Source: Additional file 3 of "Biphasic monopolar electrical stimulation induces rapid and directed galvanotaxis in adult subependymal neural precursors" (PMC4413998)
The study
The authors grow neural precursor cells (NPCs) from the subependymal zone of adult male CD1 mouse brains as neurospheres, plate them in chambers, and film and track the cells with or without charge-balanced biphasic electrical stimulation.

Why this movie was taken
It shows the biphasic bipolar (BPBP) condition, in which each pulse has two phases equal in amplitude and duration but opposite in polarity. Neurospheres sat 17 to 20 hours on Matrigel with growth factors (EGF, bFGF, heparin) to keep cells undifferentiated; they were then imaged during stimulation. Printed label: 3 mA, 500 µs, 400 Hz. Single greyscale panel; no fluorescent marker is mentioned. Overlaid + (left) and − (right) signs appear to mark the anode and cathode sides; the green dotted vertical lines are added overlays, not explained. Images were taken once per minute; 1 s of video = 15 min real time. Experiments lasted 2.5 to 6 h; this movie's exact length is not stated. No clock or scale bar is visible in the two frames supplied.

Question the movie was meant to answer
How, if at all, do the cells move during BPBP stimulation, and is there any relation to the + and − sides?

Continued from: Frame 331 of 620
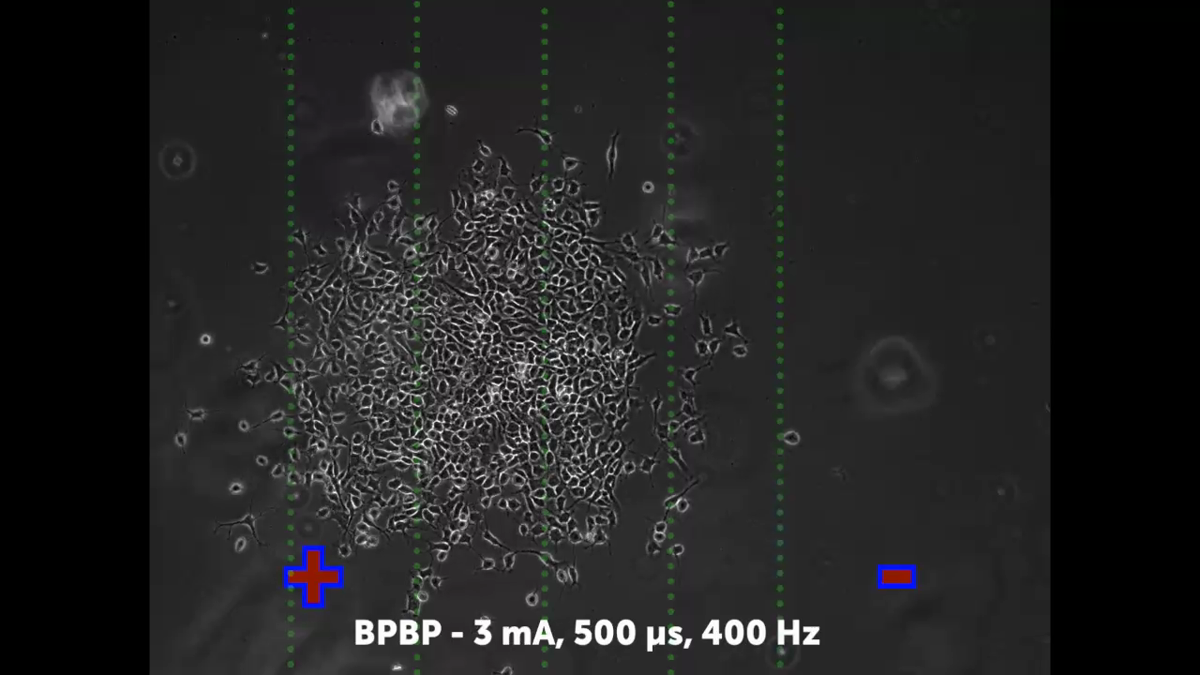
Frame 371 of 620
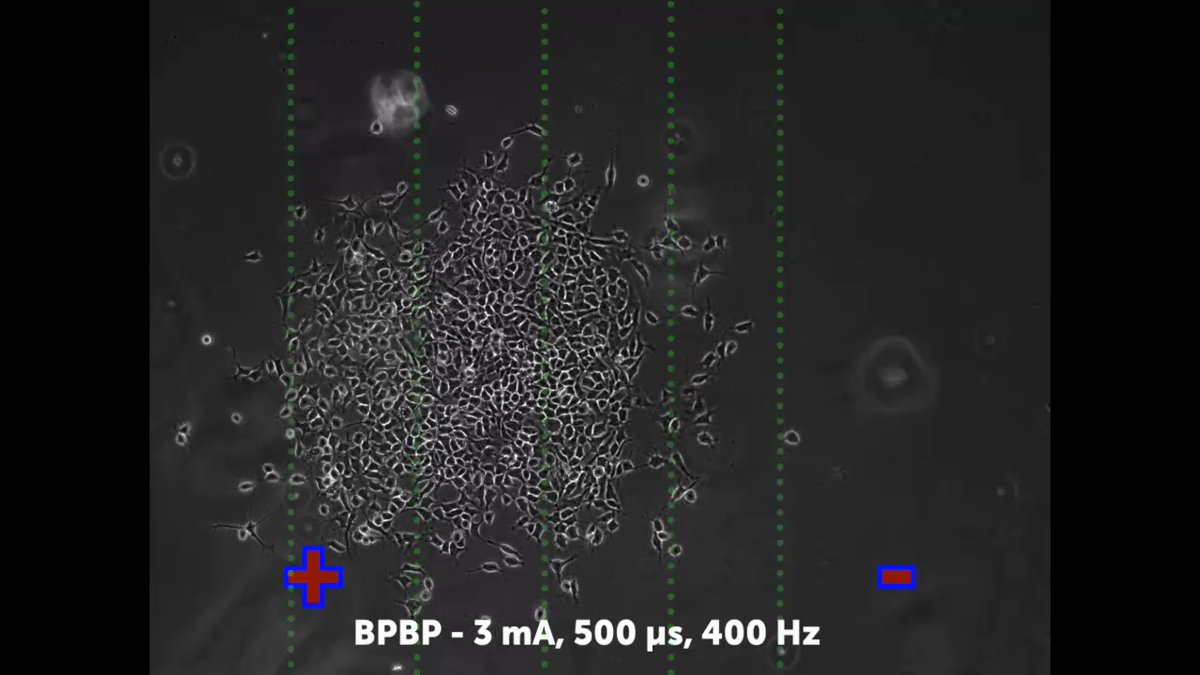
The precursors continue their separate crawl cycles, with polarity set cell by cell. Above the colony, the long spindle becomes a compact body nearer the sheet, trailing a thin process behind it. This fits traction at the front followed by rear retraction, and it carries the cell across the electrode axis. Its neighbour shifts slightly anode-ward and now meets another cell through an extended process.

Contacts remain reversible. Among the anode-side outliers, two separated cells converge until they touch, while the branched cell keeps its processes but hardly travels. Off the cathode-side edge, one cell elongates and edges cathode-ward as others regroup into a loose oblique string; the outermost cell still stays put. Below the colony, a rounded cell moves further from the sheet.

In the packed centre, several phase-bright spots fade and many elongated cells become more compact. Re-spreading after division is possible, but crowding and local rearrangement could also explain this. The sheet as a whole is not displaced toward either electrode.

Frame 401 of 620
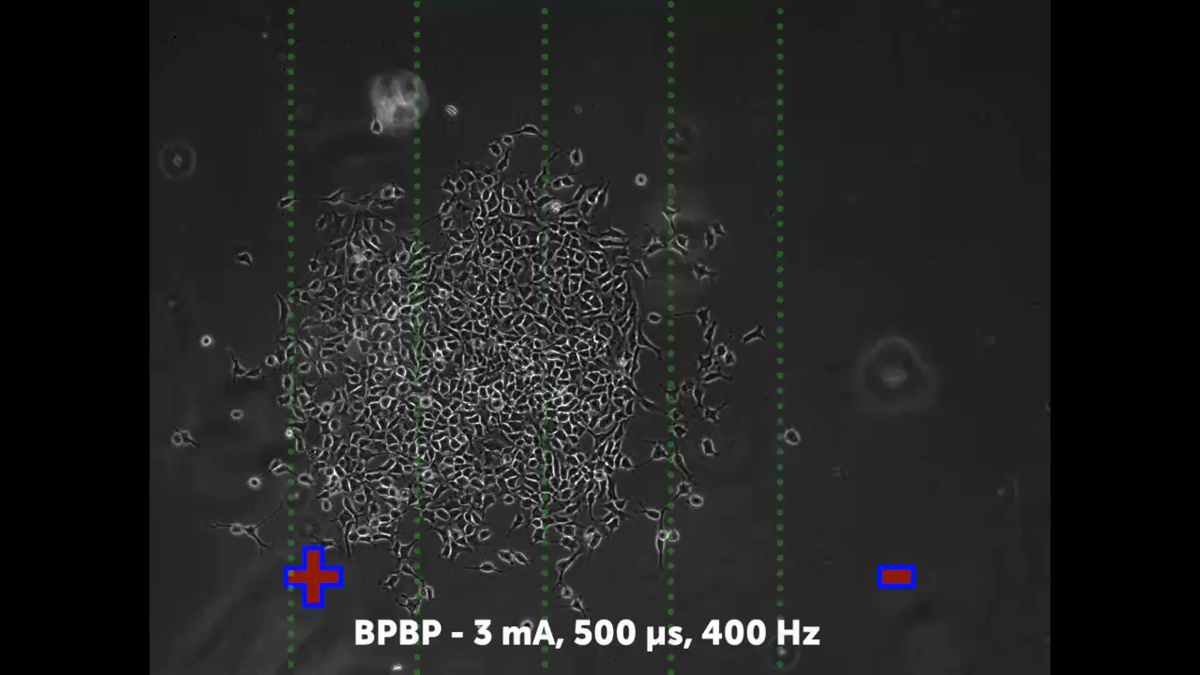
The precursors keep spreading by local rearrangement, now with somewhat more cathode-ward movement among the cells already loose on that side. The foremost spindle of the loose string advances about a body length or less, and part of the lower group shifts the same way, yet the outermost cell still does not follow. On the opposite side, a cell off the upper flank moves anode-ward and outward, another outlier edges further out, and a lower one rounds up slightly closer to the colony. Movement into free space on both sides explains this better than steering.

Below the sheet, a rounded cell continues away and slightly anode-ward, while another follows a narrow strand outward. Above it, the tall spindle is no longer distinct, and its cell has probably shortened and joined the margin.

At both lateral edges, some cells lie stretched along the sheet boundary, which probably reflects neighbour contact and local tension. New round, phase-bright cells appear in the interior; mitotic entry is plausible, but no daughters are resolved.

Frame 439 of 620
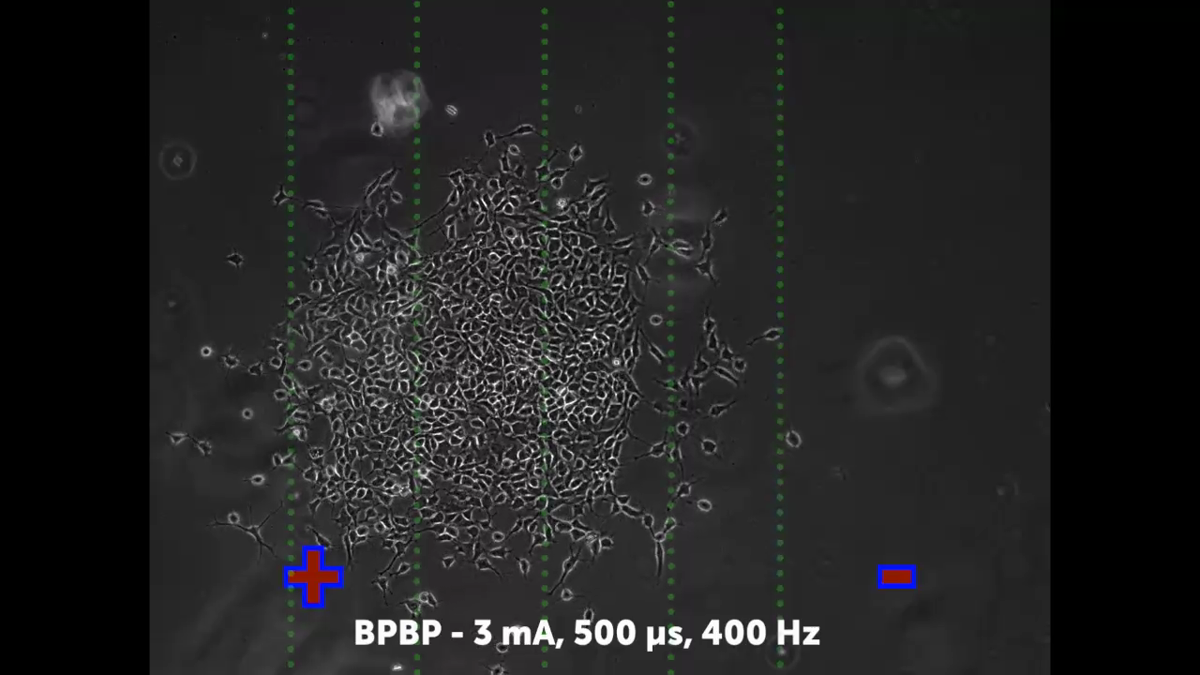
The precursors keep moving by individual persistence rather than a shared electrical heading. The foremost spindle off the cathode-side edge advances about another body length, its body leading and a thin tail drawn out behind it, as expected when the front holds and the rear releases slowly. It is the clearest sustained cathode-ward crawler so far, but the outermost cell near it still hardly moves. Higher on that side, a stretched cell appears to round up nearer the colony, and a touching pair separates across the electrode axis.

The anode-side outliers are just as mixed. A pair in contact comes apart, one member staying put while the other moves toward the colony; a rounded neighbour also edges inward, and a spindle higher up shifts slightly outward as it becomes compact.

On the upper anode-side flank, several cells become oblique spindles pointing away from the sheet, and a long thin process spans the notch, which has reopened. Along the lower margin, cells spread into bare substrate. Free space and neighbour contact probably set these local orientations. In the anode-side half of the interior, a cell that had been round for at least 20 minutes splits within a few minutes into two bodies in contact, so proliferation probably continues beneath the rearrangement, although other round cells blend back into the sheet without visible daughters.

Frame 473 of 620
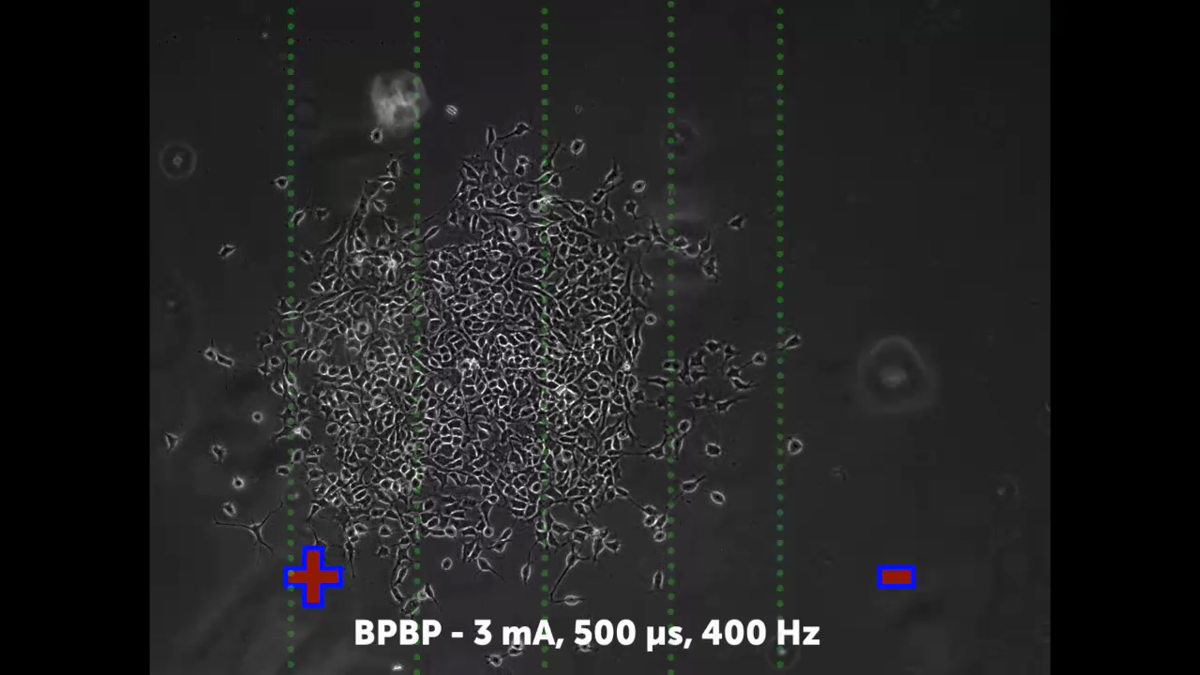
The precursors continue outward on nearly every side, each keeping its own polarity. Off the cathode-side edge, the foremost spindle gains more than another body length and other loose cells shift the same way, while the group behind it loosens into a ring around bare Matrigel. The outermost cell still barely moves, so proximity to the cathode alone does not predict a response.

Movement toward the anode continues too. The touching pair there separates, one cell edging outward and the other crawling toward the colony, while a rounded neighbour and a higher outlier travel anode-ward. The branched cell stays anchored. Below the sheet, a long spindle shortens into a compact body at its far end, consistent with rear release and carrying it across the electrode axis.

In the mid-sheet, a bright cluster of small bodies builds up against the flank of a round cell, which itself stays round. The cluster probably comes from a neighbouring cell that is blebbing or dying, or from a division that is not cleanly resolved.

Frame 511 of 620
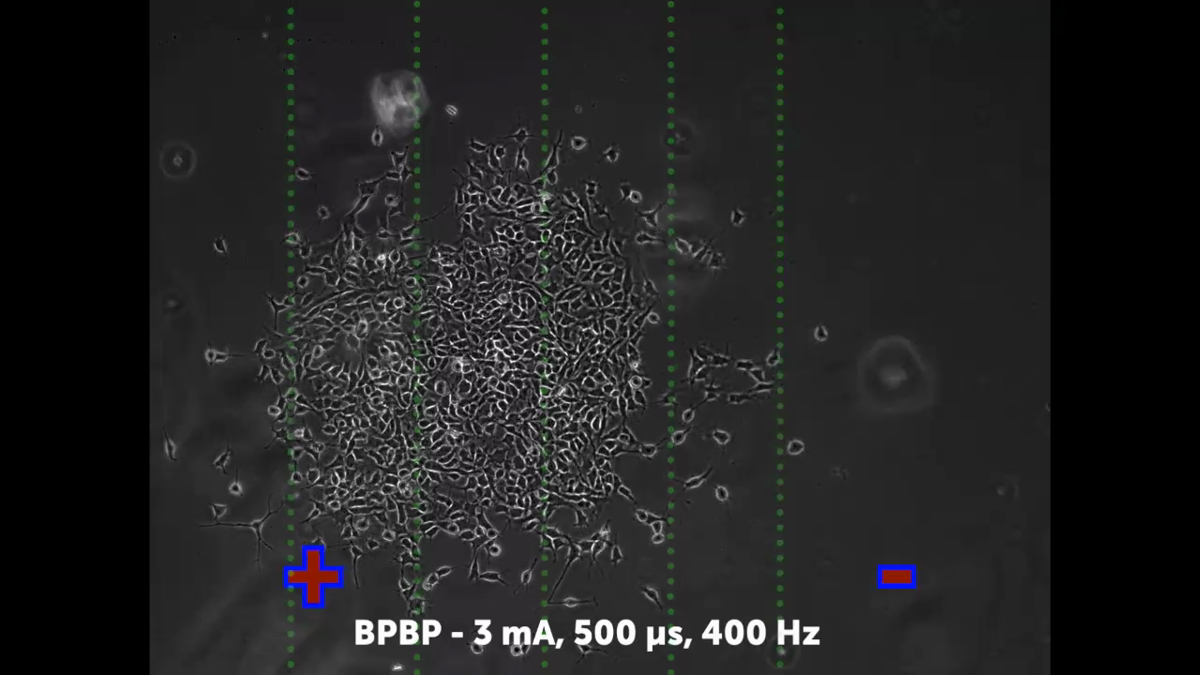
The foremost cathode-side precursor now leads clearly. Its spindle contracts into a compact body nearly two cell lengths further on, consistent with rear release after forward protrusion. The ring behind it opens and stretches cathode-ward, its cells still linked around bare Matrigel, probably by weak adhesions. This is the most coherent cathode-ward movement so far, but it remains local: the neighbouring outermost cell stays put, and others nearby travel mainly across the electrode axis.

The anode side stays mixed. One rounded outlier returns to the colony while others edge outward. The branched cell lengthens a process anode-ward with its body almost stationary, so protrusion is not matched by traction.

On the upper anode-side flank, the long spindles become shorter cells, leaving a looser string beside the open notch. In mid-sheet, the bright cluster persists instead of re-spreading as the earlier presumed daughters did, which shifts my reading toward a dying or poorly attached cell, though without a death marker this is unproven.

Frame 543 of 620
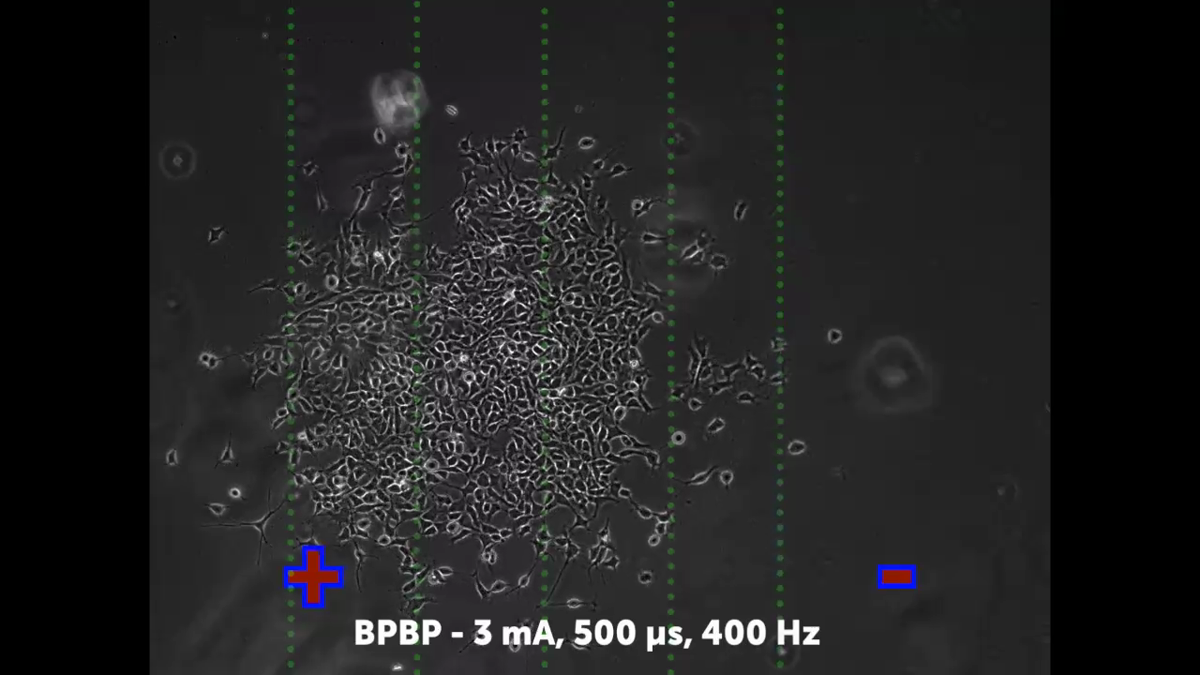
The precursors still travel on individual polarity, and the cathode-ward run is now mostly one cell's persistence. The foremost cell gains about another body length, while the outermost cell lower down hardly moves and the ring behind collapses into a tangled cluster, its members drawing together instead of following. Reversible contacts and local tension probably explain this. Higher on that side, a linked string separates into distinct cells.

On the anode side, an upper outlier shifts slightly outward, a cell at the margin extends a long process anode-ward, and the branched cell stays anchored. Above the colony, two loose cells move modestly toward the cathode.

Within the sheet, a small bare gap opens in the lower centre between stretched cells, suggesting traction overcoming weak adhesion even where packing is dense. The mid-sheet bright cluster shrinks to a compact body beside a round cell, fitting a dying or detaching cell. Higher up, another round cell becomes irregular and brighter; division and death remain indistinguishable.

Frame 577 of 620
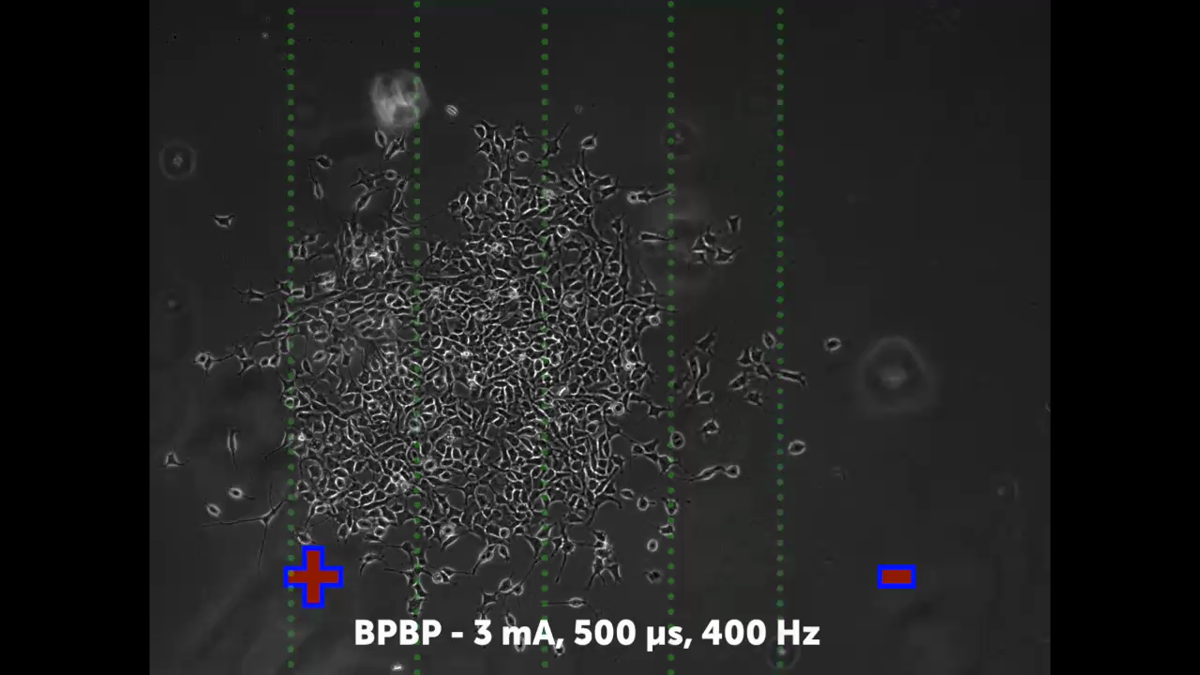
The precursors' cathode-ward run now stalls. The foremost cell ends almost where it began, slightly back and across the electrode axis, while the outermost cell lower down again stays put. Behind them, the tangled cluster pulls apart into two groups; its leading group edges cathode-ward and one member stretches ahead. This looks more like weak contacts yielding to traction than an imposed heading. Higher on that side, a loose spindle moves mainly across the axis and slightly anode-ward as other cells gather into a cluster.

The clearest division of the movie happens in the open, beyond the cathode-side edge. An isolated round cell elongates, pinches across its middle and becomes two apposed halves within about five minutes, as expected of anaphase and cytokinesis. In mid-sheet and near the anode-side flank, two more round cells become lumpy and bright, probably at the start of the same process, though blebbing or death would look similar.

On the anode side, movement is again mixed. An upper outlier moves toward the colony, while marginal cells extend further out in a linked string, and the branched cell's body shifts slightly inward. The bare gap in the lower centre largely closes, so it was a reversible opening within a cohesive sheet.

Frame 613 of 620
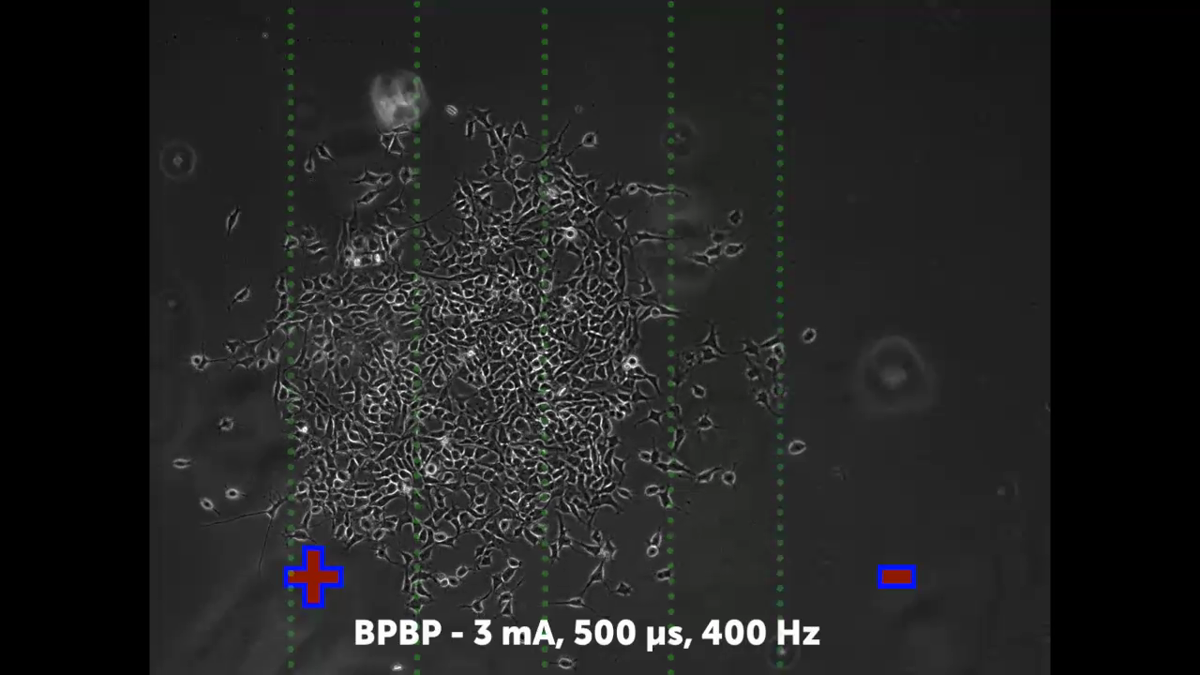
The foremost cathode-side precursor now reverses, which further weakens the case for steering. It backs steadily toward the anode by nearly two cell diameters, while the outermost cell lower down again stays put. The spindle that had led the group behind also withdraws, leaving its cells in a compact string across the electrode axis. Several cells at the sheet's cathode-side edge extend processes cathode-ward, but their bodies gain little ground. On the anode side, one cell leaves the marginal string and moves outward, whereas two far outliers edge inward. Such reversals fit intermittent individual polarity.

Both lumpy round cells, in mid-sheet and near the anode-side flank, resolve into paired bodies, which makes division much likelier than death there. The isolated pair beyond the cathode-side edge has flattened and stretched out, as daughters should after cytokinesis. Meanwhile one cell in the upper cathode-side part of the sheet, one near its cathode-side edge and one in the lower centre become round and phase-bright, plausibly for mitosis.

On the upper anode-side flank, two bright bodies look like another pair, but one of them was already bright and compact long before the other brightened, over a cell diameter away, so they more likely are separate dying or detached cells. A gap widens in the packed centre as neighbours pull apart, so traction still locally exceeds adhesion.

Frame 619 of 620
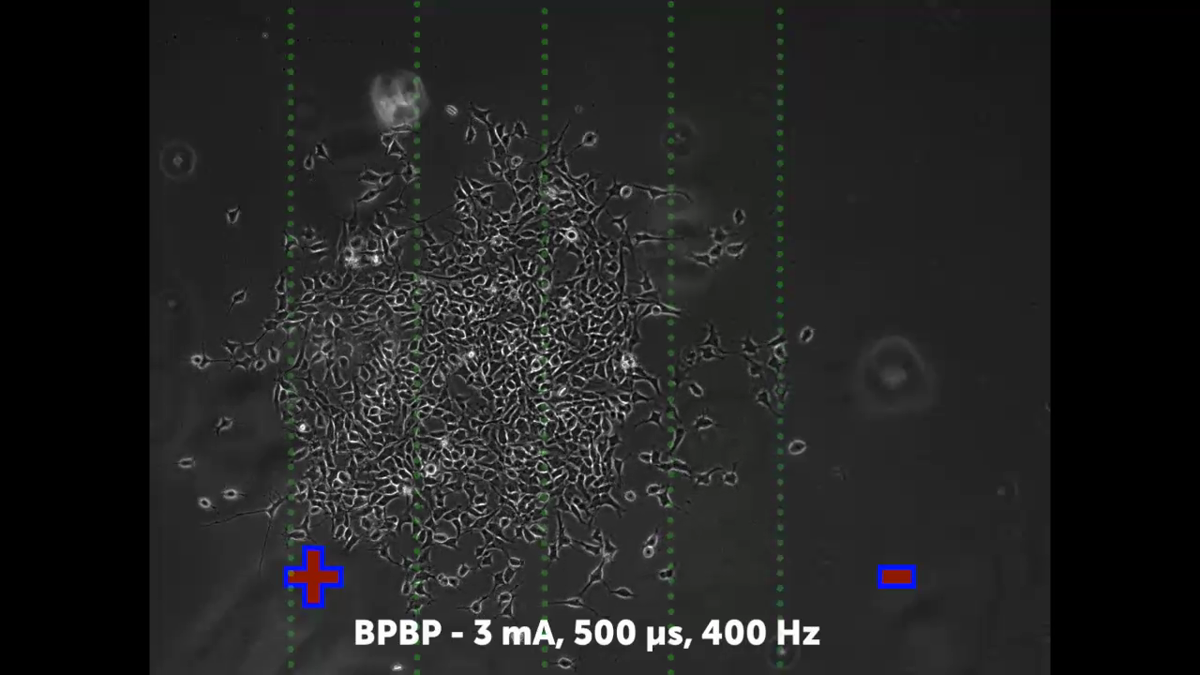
The round precursor at the sheet's cathode-side edge loses its smooth outline and becomes lumpy, while the round cells higher in the sheet and in its lower centre keep their shape. The edge cell is still a clean ring almost to the end, so the change takes only a minute or two if the video plays at a normal rate. This fits a contracting, blebbing cortex at the start of cleavage, which earlier round cells also showed just before pairs appeared. No separate daughters are visible before the film stops, so division remains unproven. The bright bodies on the upper anode-side flank have not spread, in keeping with dying or detached cells.

Crawling is slight over so short a time. An upper anode-side spindle shortens into a compact cell, probably by rear retraction, and a lower outlier edges toward the colony. The foremost cathode-side cell slips slightly back, its outermost neighbour stays put, and the central gap remains open.

The movie therefore ends with motile, probably proliferating precursors dispersing around a sheet with no evident steering toward either electrode. Averaged over all trackable cells and the whole film, net drift along the electrode axis is only about a hundredth of a cell diameter per 20 minutes, against typical moves of nearly half a diameter.

